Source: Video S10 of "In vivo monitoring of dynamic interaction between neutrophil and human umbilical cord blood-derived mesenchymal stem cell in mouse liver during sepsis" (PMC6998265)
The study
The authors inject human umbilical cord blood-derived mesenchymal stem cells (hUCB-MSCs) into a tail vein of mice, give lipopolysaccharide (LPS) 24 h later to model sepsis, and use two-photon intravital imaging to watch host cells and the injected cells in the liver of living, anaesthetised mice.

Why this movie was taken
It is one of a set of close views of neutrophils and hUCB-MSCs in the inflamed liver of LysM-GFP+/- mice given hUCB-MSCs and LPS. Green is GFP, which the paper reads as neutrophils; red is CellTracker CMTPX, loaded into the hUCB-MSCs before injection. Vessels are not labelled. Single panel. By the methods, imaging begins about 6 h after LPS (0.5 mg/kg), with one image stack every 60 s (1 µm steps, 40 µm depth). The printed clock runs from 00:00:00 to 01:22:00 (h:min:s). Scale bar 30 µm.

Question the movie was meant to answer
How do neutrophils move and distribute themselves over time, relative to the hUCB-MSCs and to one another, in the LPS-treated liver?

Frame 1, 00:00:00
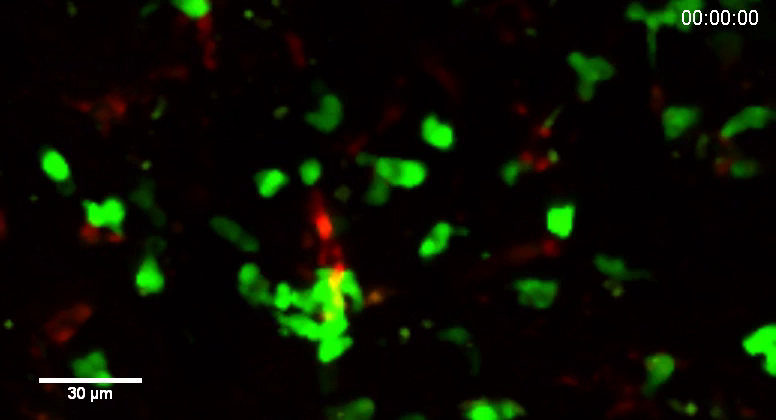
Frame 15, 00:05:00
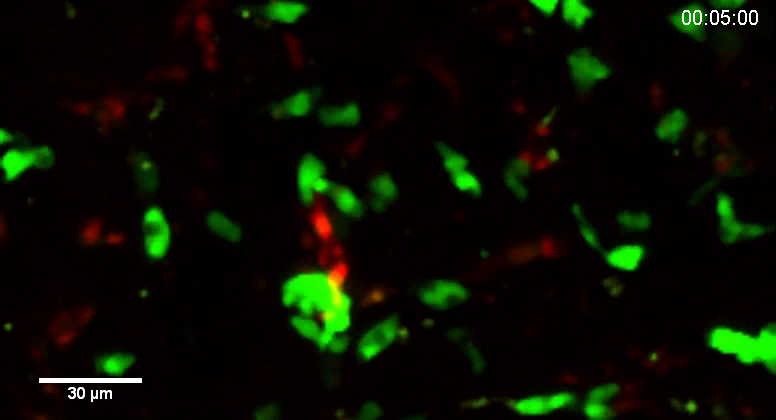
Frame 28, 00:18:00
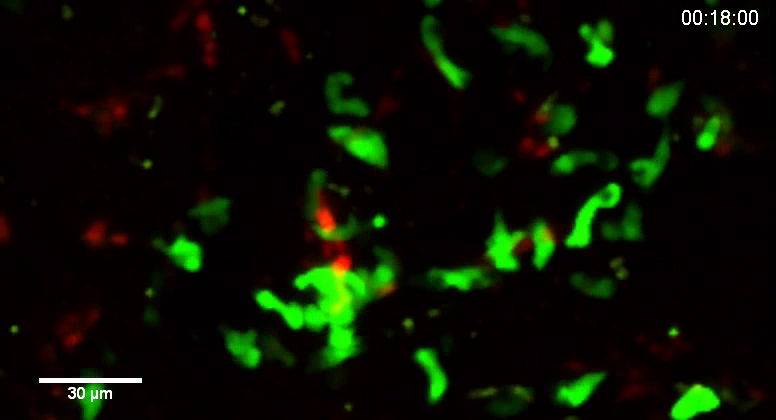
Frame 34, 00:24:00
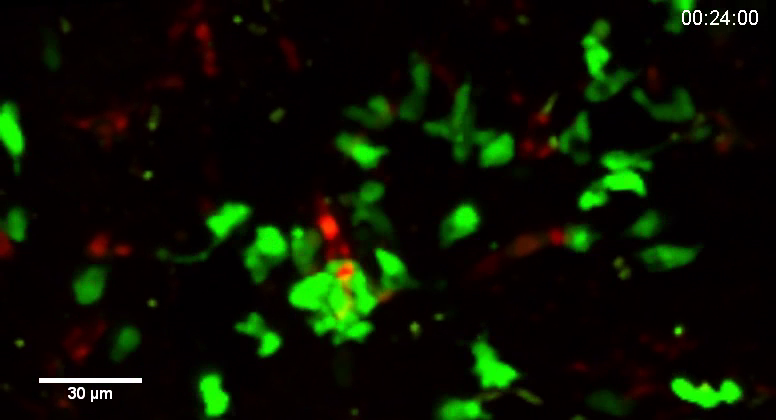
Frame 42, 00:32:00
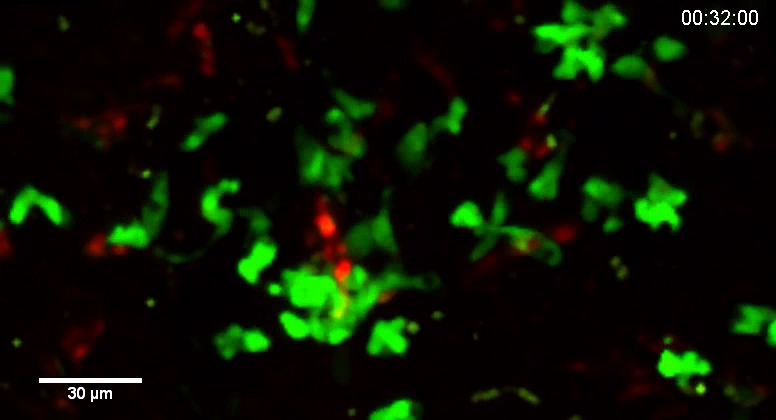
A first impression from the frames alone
The MSC loses its labelled process inside the neutrophil mass and condenses into two rounded beads. Seen: a thick column running into the aggregate thins to a thread and breaks. The granular mid-shaft disappears and the lower bright part draws 3-4 µm toward the upper part (about 43-48 min), leaving two compact beads. Earlier measurement put most of the loss within the aggregate, while label elsewhere stayed bright until later, so uniform bleaching is unlikely. Inference: neutrophils may nibble the process (trogocytosis), the cell may fragment by apoptosis, or a process may retract under attack. This is a possible direct view of an infused MSC being dismantled.

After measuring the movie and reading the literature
Labelled strand breaks and recoils inside neutrophil cluster
In one cell-like structure in one movie, a dye-labelled strand running into a cluster of neutrophils fades over about half an hour and parts at about 45 minutes, and the bright piece above it shifts about 3.5 micrometres away while the strand's tip stays behind; whether the neutrophils caused it is untested.

The neutrophil cause could not be established, and what tests were possible did not support it: no label was seen leaving in neutrophils, stalk loss did not follow local neutrophil turnover (r = -0.18), and thin red processes in S15 faded with no aggregate around them. What stands is a well-resolved description of one structure.

A red CMTPX column about 26 um long runs into a neutrophil mass. It has an upper bead, granular shaft, lower bead, stalk and small foot. Stalk signal holds at about 155 for 13 min, steps to about 110, fades, and reaches background by 47 min. At 42 min it is at 0.31 of its start, below the foot (0.90), both beads (0.91-0.97, clipped) and all 11 other red sites (0.68-1.58); a fragment beside the mass is at 0.58. The fall is present in raw red.

As the stalk goes, the lower bead moves. Its distance from the upper bead falls from 13.8 to about 10.3 um between 42 and 48 min, over ten times the usual fluctuation. Both of its edges move by 3-4 um, so it shifts rather than only erodes. The upper bead, foot and side fragment keep their spacing then, though landmarks wandered by up to 3-4 um earlier, partly through tracking slip. The lower bead was already shortening from about 13 min, and shaft granules merge with it rather than being shown to vanish.

The best reading is break-up of an already beaded, probably dying labelled structure within an aggregate. Withdrawal of a process, local dimming and a depth tilt remain open without raw stacks. Label below the bead fell from 59k to 14k without a gain above, within clipping limits. Trogocytosis, apoptosis and tension are all untested.

Elsewhere, break with recoil was found in 0 of 4 time-lapse movies: a detector that finds this event flagged 11 of 298 objects in S3, S4 and S15, none of which shows it, and a contacted rod in S6 stays whole. Those movies are shorter than this event took.

The paper prints the start and end states in Fig. 4f and says the cells were not entirely engulfed; it claims neutrophil cleavage generally but does not measure this loss. PMC3625565 already filmed granulocytes and a fragmenting labelled hMSC in marrow over 40 min, and PMC3458305 found no viable MSCs in liver, so the red may be debris or a host cell carrying label. The remaining new part is one timed break-and-shift in liver.

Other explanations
1. Active withdrawal of a living or dying cell's process, or release of tissue tension, with neutrophils as bystanders: 0.2. For: structure beaded and shortening before the break. Against: label below the bead is not recovered above it (clipping limits this). Overlaps the best explanation.
2. Local dimming (bleaching, leakage, quenching) of thin dye-poor parts plus unrelated bead movement: 0.15. For: thin processes fade without aggregates in S15, some objects in S3; side fragment also fell to 0.58. Against: bead translation coincides with the stalk reaching background.
3. Depth shift or tilt: 0.1. For: S15 losses coincide with a field jump; main-movie field drifts from t28 on and raw stacks are unavailable. Against: both stalk ends remain visible, upper-side and upper-foot distances hold through t40-48. Overlying GFP cannot explain it, as raw red also falls.
4. Registration error or bleed-through alone: <0.02.
Identity doubt: red is MSC-derived label, not proof of an MSC; the column is about 4 um wide.

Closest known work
PMC3625565 (opened) is nearest: LysM-GFP mice, CellTracker-labelled hMSCs i.v. one day earlier, LPS. One hMSC broke into multiple fragments over 40 min, taken up by GFP+ cells; fragmentation began before LPS. Same: reporter, label type, swarm, time scale, break-up. Differs: bone marrow; discrete pieces with visible uptake. Left as new: liver, and a timed parting with a 3.5 um shift of the remaining bead (1 event).
PMC3458305 (opened): no viable MSC outside lung after i.v. infusion; liver label probably debris or phagocytosed cells.
PMC10877762 (opened in passages): Kupffer cells remove grafted hepatic progenitors; no such single-cell movie in passages read.
PMC5815619 and PMC6763726 (abstract openings only): neutrophil trogocytosis of Trichomonas; complement-aided monocyte uptake of MSC.

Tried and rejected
Field drift, bleed-through and one-sided bead erosion as the cause of the shift (rejected). Uniform bleaching up to t42 (rejected, though 4 of 11 references were below 0.9 and most decline later). Label conserved in the beads (not seen; clipped). Red carried off by neutrophils (not detected; weak null). Stalk loss timed to neutrophil turnover (no support). Two object-persistence detectors were discarded: one was inflated by local movement, one missed the known event; only the a check version passed its positive control.

